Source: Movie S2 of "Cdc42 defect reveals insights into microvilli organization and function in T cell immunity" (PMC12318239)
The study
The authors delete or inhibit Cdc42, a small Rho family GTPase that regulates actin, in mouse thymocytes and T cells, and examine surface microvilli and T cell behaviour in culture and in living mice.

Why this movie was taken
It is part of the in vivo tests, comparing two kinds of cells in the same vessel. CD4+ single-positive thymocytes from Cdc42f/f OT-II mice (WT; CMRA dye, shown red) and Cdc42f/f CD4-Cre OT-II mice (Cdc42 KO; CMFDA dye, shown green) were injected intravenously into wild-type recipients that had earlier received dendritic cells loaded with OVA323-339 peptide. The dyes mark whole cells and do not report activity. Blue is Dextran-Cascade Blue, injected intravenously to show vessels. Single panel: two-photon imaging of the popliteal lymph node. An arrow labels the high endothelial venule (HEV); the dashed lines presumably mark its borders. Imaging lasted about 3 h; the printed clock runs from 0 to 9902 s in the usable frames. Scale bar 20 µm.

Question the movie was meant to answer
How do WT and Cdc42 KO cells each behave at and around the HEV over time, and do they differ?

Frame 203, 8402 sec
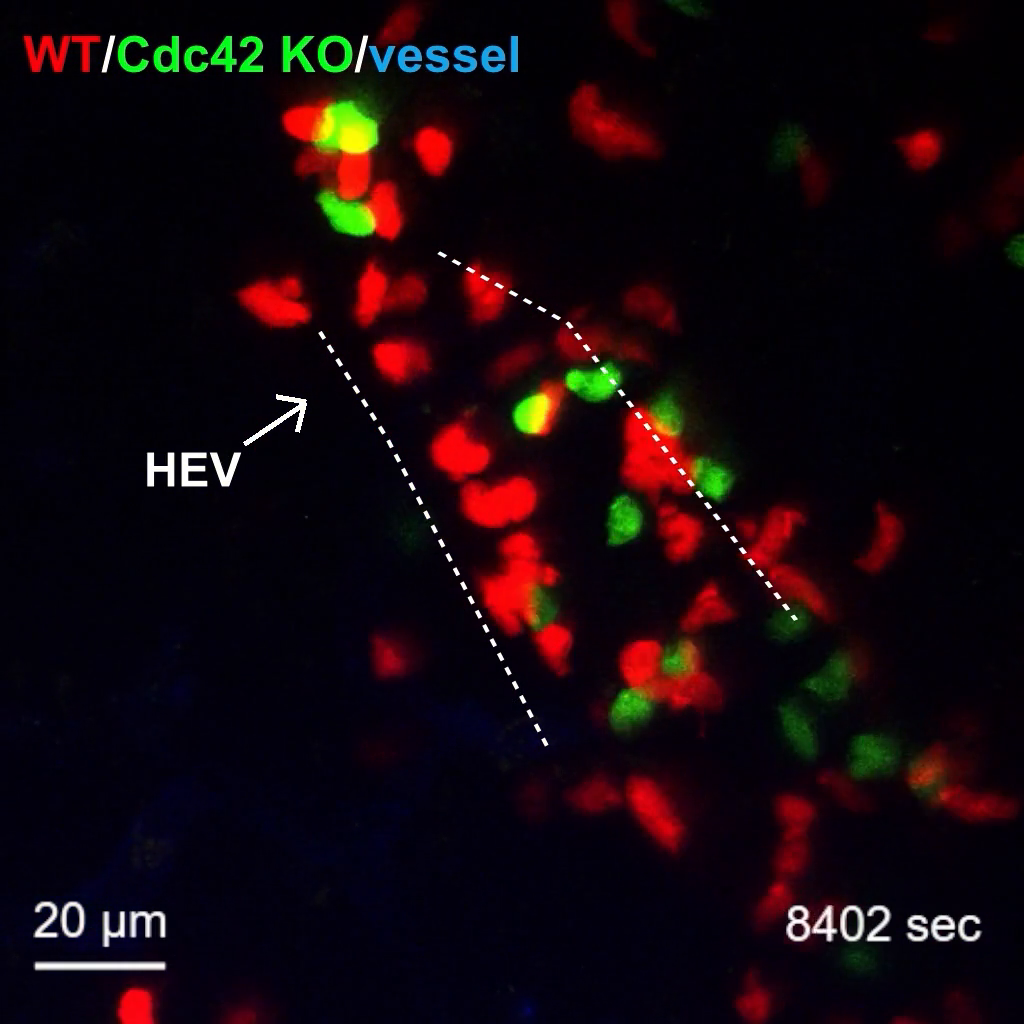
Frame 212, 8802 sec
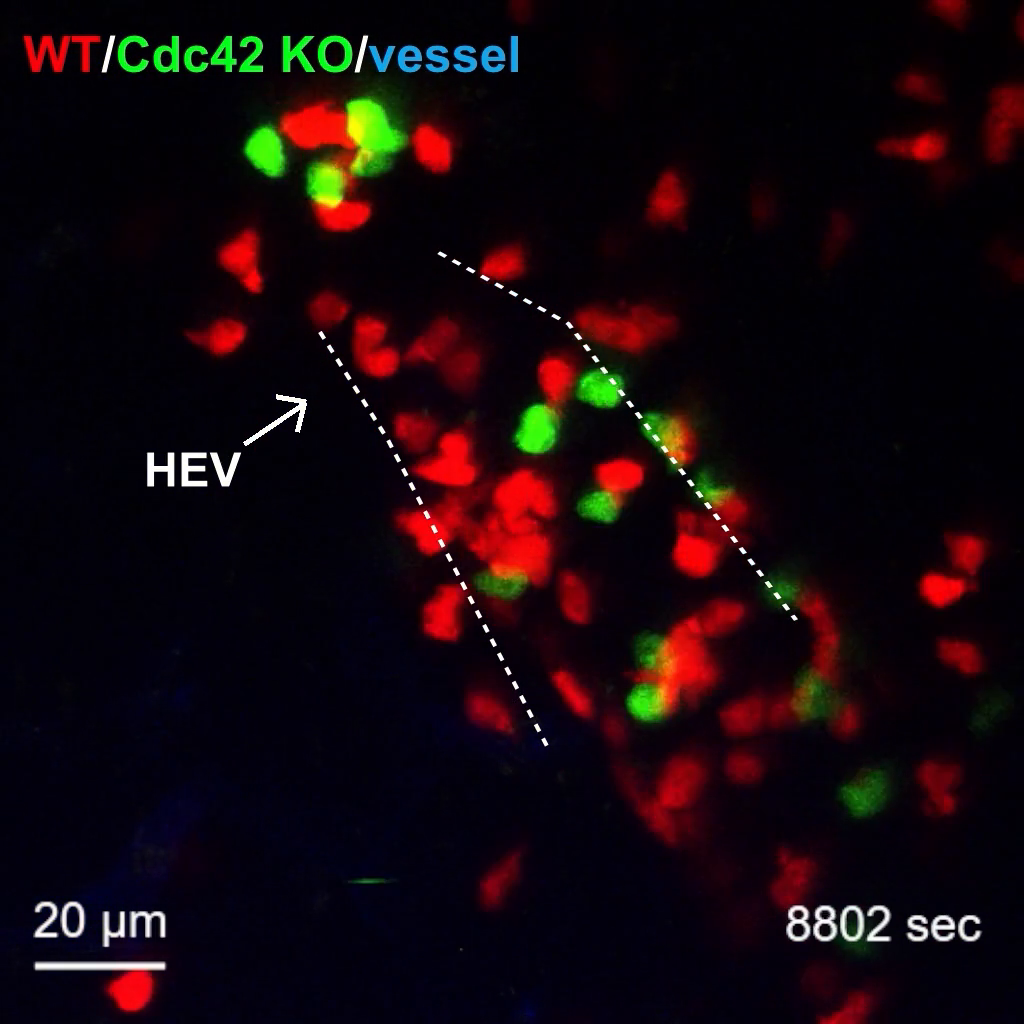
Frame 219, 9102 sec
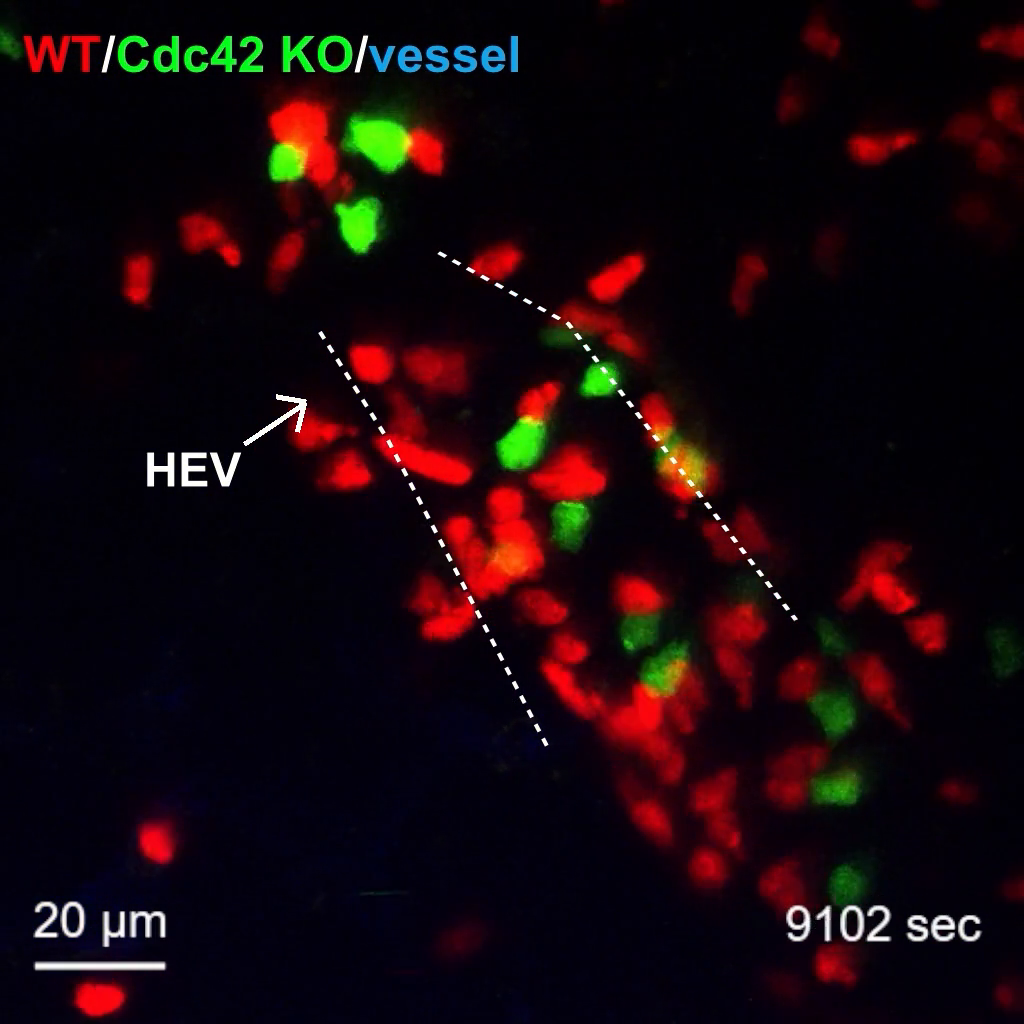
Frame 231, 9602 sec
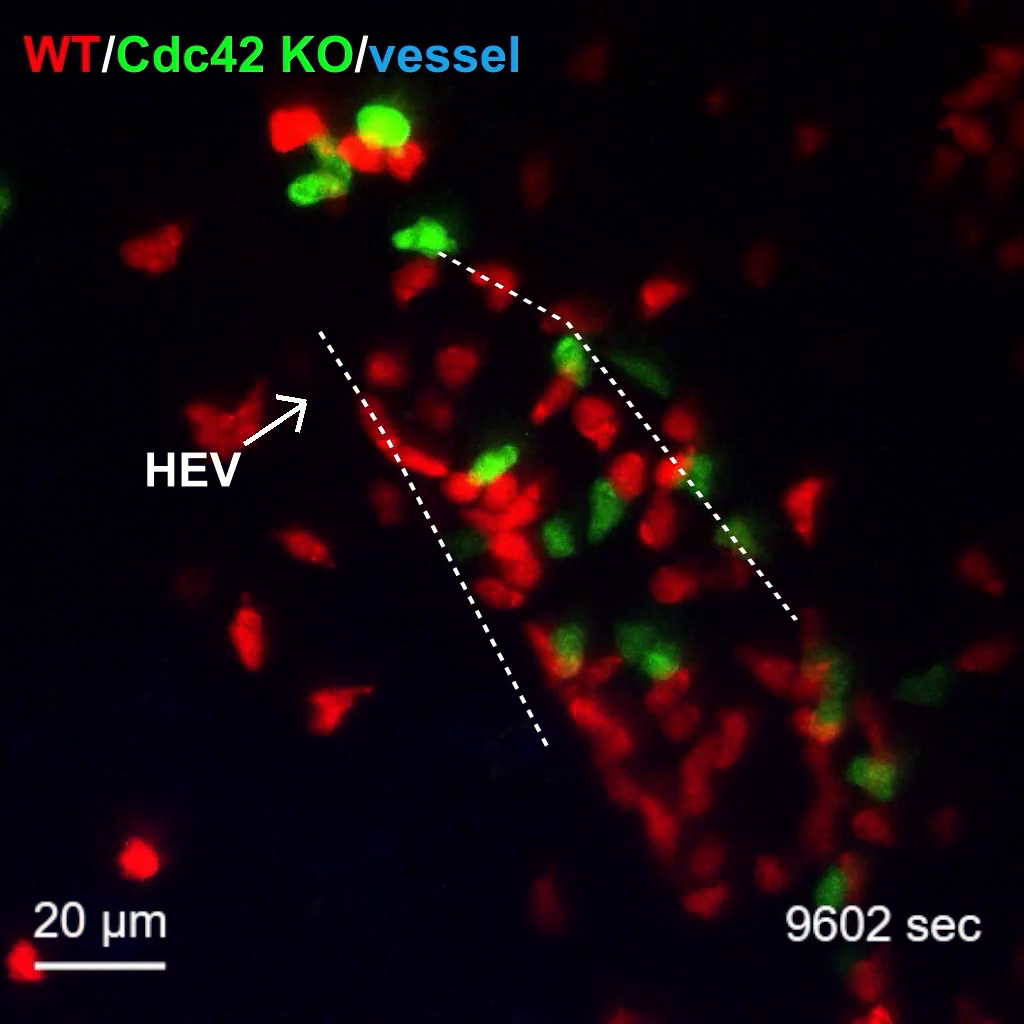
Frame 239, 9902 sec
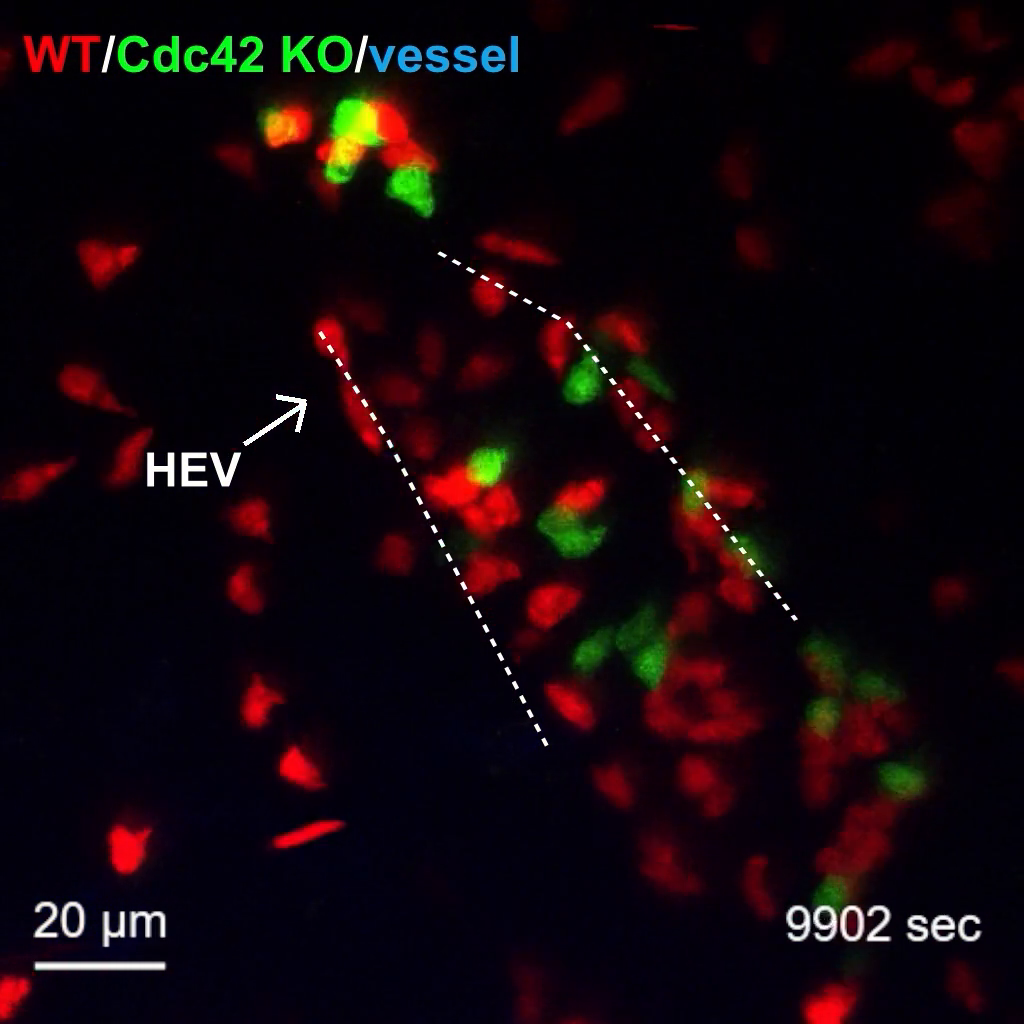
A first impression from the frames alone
WT cells leave in a late burst from one wall segment after crowding there. Seen: the left-hand tissue is nearly free of cells for about two hours. WT cells pack against the middle of the left wall at about 8700 to 9100 s, then several disperse within about 800 s, with about eight in that tissue at 9902 s. Established: elsewhere T cells leave the perivascular channel through few sites after a delay. Inference: a shared exit site may have opened, or cells that entered together finished a similar dwell time. The burst is more informative than scattered exits because the right-hand tissue lies near other vessels.

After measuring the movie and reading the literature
Late cells left of vessel: mixed arrivals
Normal T cells do appear late in the nearly empty tissue left of a lymph node vessel, but of 11 cells there at the end only one clearly and one probably left through the crowded stretch of wall, so a burst through one opened exit is not shown.

Tests the claim needs but this movie cannot give come first: depth, a stromal or endothelial label, and entry times. Without them neither a shared exit nor a matched dwell time can be tested.

The reader saw that tissue left of the high endothelial venule (HEV) stays nearly empty for about two hours, that wild-type (WT) cells pack against the left wall near 8700-9100 s, and that about eight are in that tissue at the end. The picture is right. There is one new image per 100 s. Left-tissue red area is near zero until about 6700 s and about 4.4 cell-equivalents after 9200 s, while load inside the wall peaks at 8900 s. Static specks do not shift late.

The origin claim is not supported. Of 11 cells left of the line at 9900 s, one clearly crossed the mid-left stretch (8800-8900 s) and one probably did (about 9000 s). Two are ambiguous: at 8800 s two cells were already outside, one having wandered back to the wall and one climbing along its outer side. One dim cell near the wall has an unseen origin. The other six were not traced to the segment: some rounded the top corner, appeared dim away from the wall, or were already near the lower edge. So 2, at most 5, of 11 fit. Another cell left the same stretch at 6700-7300 s, before the crowding peaked.

Clustering in time depends on the list. With three or five exits it is no more than chance (p 0.12-0.59). Counting both lower cells, or these plus the dim one, gives p 0.018-0.41 across choices, some below 0.05 and uncorrected. Planted tight bursts are detected. That evidence goes partly against my reading, as does the coincidence with peak load. Some of the later fall in wall load is dimming. Right-hand tissue held WT cells from about 2400 s. A capillary joins the HEV where the clearest cell leaves.

The best account is ordinary staggered extravasation mixed with arrivals from elsewhere (about 0.7, inference), in one vessel. The one other HEV movie shows no left-side release but ends at 3000 s.

The source paper's Fig 7A labels one of these cells extravasated and counts such cells at 9600 s, without site or timing. Sequential use of one exit by several T cells in popliteal HEVs is already described in 3D (PMC9715433). Nothing supported here goes beyond that.

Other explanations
1. Shared exit site used in sequence. For: A1 and the 6700-6900 s cell cross within about 15 um; known biology (PMC9715433). Against: crossings span about 30 um, no stromal label. About 0.3, compatible with the best explanation.
2. Exit newly opened by crowding, giving a burst. For: wall load peaks at 8900 s; the generous event lists of a check. Against: an earlier exit before the crowding, only 2 of 11 supported exits, no excess with the stricter lists. About 0.07.
3. Matched dwell times of cells that entered together. No entry times can be read: the packed cluster overlaps and saturates at 100 s sampling. Untested; about 0.08.
4. Focus change. For: dim newcomers and dimming from 9500 s. Against: A1 is followed across the line; no lateral drift. Adds to the count; about 0.1 as sole cause.
5. Exit from the capillary that joins the HEV. For: A1 starts over the capillary mouth and then runs to its left. Depth is not available. About 0.15 for A1/A2.

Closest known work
PMC9715433 (opened in passages): 3D intravital imaging of popliteal node HEVs. Same: several T cells cross the stromal sheath one after another at one site, on average 2.8 per hot spot in 3 h and rarely up to eight, after about 21 min in the perivascular channel in wild type; it cites earlier 'exit ramps'. Differs: labelled endothelium and stroma, 3D tracks, not thymocytes. Passages read do not describe a crowding-triggered burst. PMC6581778 (opened in passages): F-actin in lymphocytes crossing HEVs; passages returned gave no shared exit or burst. PMC11845304 and PMC8487881: search results only. Left as new: nothing supported.

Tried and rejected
Phase correlation failed on a library argument, replaced by masked correlation; early blue shifts there come with fading dextran, are not matched in green, and were not taken as drift. First count used a slightly misplaced line; refitted in a check. My first tally ('at most four of about eight') was too low for the upper bound; corrected to at most five of 11. Lateral drift rejected; pure focus change rejected for A1 only. Clustering: none with strict lists, sometimes p<0.05 with generous lists, planted bursts detected.

